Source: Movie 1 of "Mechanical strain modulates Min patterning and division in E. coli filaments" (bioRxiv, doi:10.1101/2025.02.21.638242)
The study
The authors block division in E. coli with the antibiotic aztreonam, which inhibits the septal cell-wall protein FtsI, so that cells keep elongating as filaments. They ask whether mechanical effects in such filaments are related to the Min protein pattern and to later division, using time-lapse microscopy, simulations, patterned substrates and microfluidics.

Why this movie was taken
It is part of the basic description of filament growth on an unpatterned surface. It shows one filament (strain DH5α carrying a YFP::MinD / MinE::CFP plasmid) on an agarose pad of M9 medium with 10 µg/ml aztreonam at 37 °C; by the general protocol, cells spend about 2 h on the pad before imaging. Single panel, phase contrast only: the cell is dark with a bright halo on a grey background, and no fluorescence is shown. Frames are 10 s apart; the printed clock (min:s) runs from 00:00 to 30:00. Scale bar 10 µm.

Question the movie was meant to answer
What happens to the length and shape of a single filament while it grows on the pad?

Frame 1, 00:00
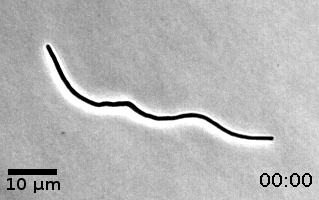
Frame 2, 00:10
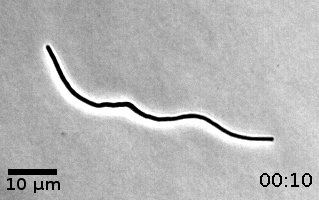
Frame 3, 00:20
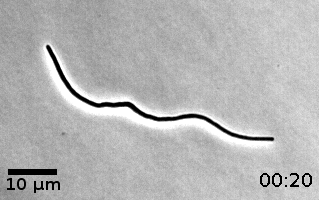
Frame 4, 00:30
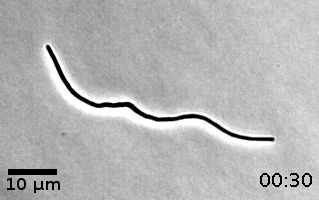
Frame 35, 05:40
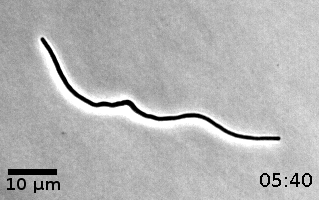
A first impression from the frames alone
The ripple beside the fold drifts outward first, then reverses and moves toward the fold. Seen, by eye in the close-ups: the outer trough on the arc side moves about 1 µm toward the arc-side pole during roughly the first half, then returns by about 0.5-0.7 µm from about 16-20 min on, while the speck on the pad stays put. The earlier notes report only the inward phase. Inference: the point where wall flow divides between 'out to the pole' and 'into the fold' may start on the fold side of this trough and pass to its pole side near mid-movie. A constant pole speed predicts such a crossing: at first the short arc arm makes less new wall than its pole exports, so it must be pushed from the fold region; once longer it makes more than it exports and begins to feed the fold. The reversal coincides with the bend becoming a hairpin, so a softer fold drawing in its neighbours is an alternative cause. Troughs are shapes and not material marks, so this is indirect.

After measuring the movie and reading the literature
Filament beside fold moves out, then back in
In one growing E. coli filament that buckles into a hairpin, the bends on both sides of the fold first spread apart by just over a micrometre and then, once the fold has turned roughly a right angle, drift back toward it; whether the cell wall itself flows this way is untested.

What is missing comes first. This is one filament, seen only in outline. No wall label exists, no second forming hairpin could be tested, and a model test went partly against my reading.

A division-blocked E. coli filament must put new wall somewhere: it can push its poles outward or feed a buckle. The first reader saw a trough beside the hairpin move away from the fold and return, and proposed that the arm grows long enough to outproduce its pole, so a flow divide crosses the trough.

The motion is real. With drift removed using two pad specks, the outer trough moves 0.75-0.9 µm poleward, turns at 14-15 min and returns 0.4-0.7 µm. The crest turns at 12-13 min and the inner trough at about 9 min: 3 of 3 extrema, nearest the fold first. The MinD channel of the same cell agrees.

The other arm mirrors it near the fold. Three of three features there move poleward, turn at about 13 min and come back; two further out do not return. The right-hand motion is small, and smaller still with the second tracker. The span between flanking troughs, which drift cannot affect, widens from 12.1 to 13.5 µm by 13.8 min, then shrinks to 12.3 µm.

This turn comes as the fold passes roughly a right angle. Slack between the troughs then rises steeply and both poles slow by about a fifth, while total elongation speeds up. Pole speed is thus not constant. The reader's rule fits the left trough fairly well, but on the right it predicts inward motion from the start, which is not seen. Arm lengthening is part of the balance, not a sufficient cause.

My preferred account, fold uptake, is also incomplete. An unfitted growing elastic rod with drag reproduces a widening-then-narrowing span in 31 of 60 settings, near the right fold angle, but never reversal on both arms. The right arm's early outward motion stays unexplained; unequal growth of the arms, or bends shifting along the wall, could produce it.

The paper shows this filament in Figs 1A and 2 but measures curvature along the cell, where the reversal cannot appear; the other figures opened (5, A1, A2, A6) do not show it. The nearest paper opened, PMC6274349, describes adhesion-dependent buckling of filamentous E. coli without such local motion in the passages read; growing-rod theory (PMC6510852) makes it unsurprising in kind. Sparse outer-wall labels on both arms, in several filaments, would decide it.

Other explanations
1. Reader's mechanism (constant pole speed; the arc arm outgrows what its pole exports): about 20% as main cause. For: on the left, Vp-gU predicts T1 at +0.119 then -0.064 µm/min; observed +0.068, -0.062; the predicted inside-first order is seen. Against: pole speed falls about 18% left and 22% right; of T1's velocity change of 0.130, about 0.055 equals tip slowing and 0.079 faster arm lengthening. On the right it predicts inward motion from the start (R144, R150, R156: -0.05 to -0.08), but 3 of 3 move outward (+0.014 to +0.064); late it predicts -0.23 to -0.27 against -0.045 to -0.052. Note that left C1 and T2 fit less well than T1 late (T2 -0.128 predicted, -0.039 seen).
2. Shape evolution without much wall transport (ripple deepens, fold legs rotate): about 20-25% as a substantial contributor, and not excluded by any test here. It would also ease the right-arm misfit.
3. Bends fixed in a pad groove, wall sliding through: under 10% alone; feature distance from the pole stretches roughly in proportion along each arm (about 1.24x right, about 1.5x left), unlike a fixed track.
4. Stage drift or tracking artefact: under 2% (drift-free span, opposite directions, two trackers, second channel).
5. Unequal growth of the arms: open; cannot be told from wall sliding past bends, and if true it would undo the uniform-growth predictions used against rival 1.

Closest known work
PMC6274349 (opened, keyword passages) is the nearest: fimbriated filamentous E. coli buckle and loop when adhesion stops their ends slipping, measured as end-to-end distance over length. Same: competition between end slip and buckling. Left as new: local, two-sided out-then-in motion of bends beside a forming fold, with both tips slowing, in one filament.
PMC6510852 (opened, keyword passages): post-buckling of a growing planar rod on an elastic foundation. Same: physics class. Differs: clamped ends, no bacteria, no moving zero-velocity point in the passages read.
PMC11178357 (not opened; abstract): self-buckling of gliding cyanobacteria, driven by motility, not growth.
Not readable: Goldstein & Goriely 2006 and Honda et al. 2015, both cited by PMC6274349; a search did not find Honda. Either may already contain this kinematics.

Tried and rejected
Background registration as a drift measure: disagreed with both specks and between regions, probably fixed illumination pattern. Drift as the cause: excluded by the drift-free span. Tracks that hopped between neighbouring extrema (L78, part of R212) were not used; R194 is noisy and used only for 'no return'. The automatic midline of the last frame cut across the hairpin and was left out of the late budget. Constant-pole-speed crossing: fails on the right arm. Drag-elastica with uniform growth, as a full account of both arms: fails, 0 of 60. One robustness run crashed, replaced by a check. Movie 5 checked for a second forming hairpin: none usable.

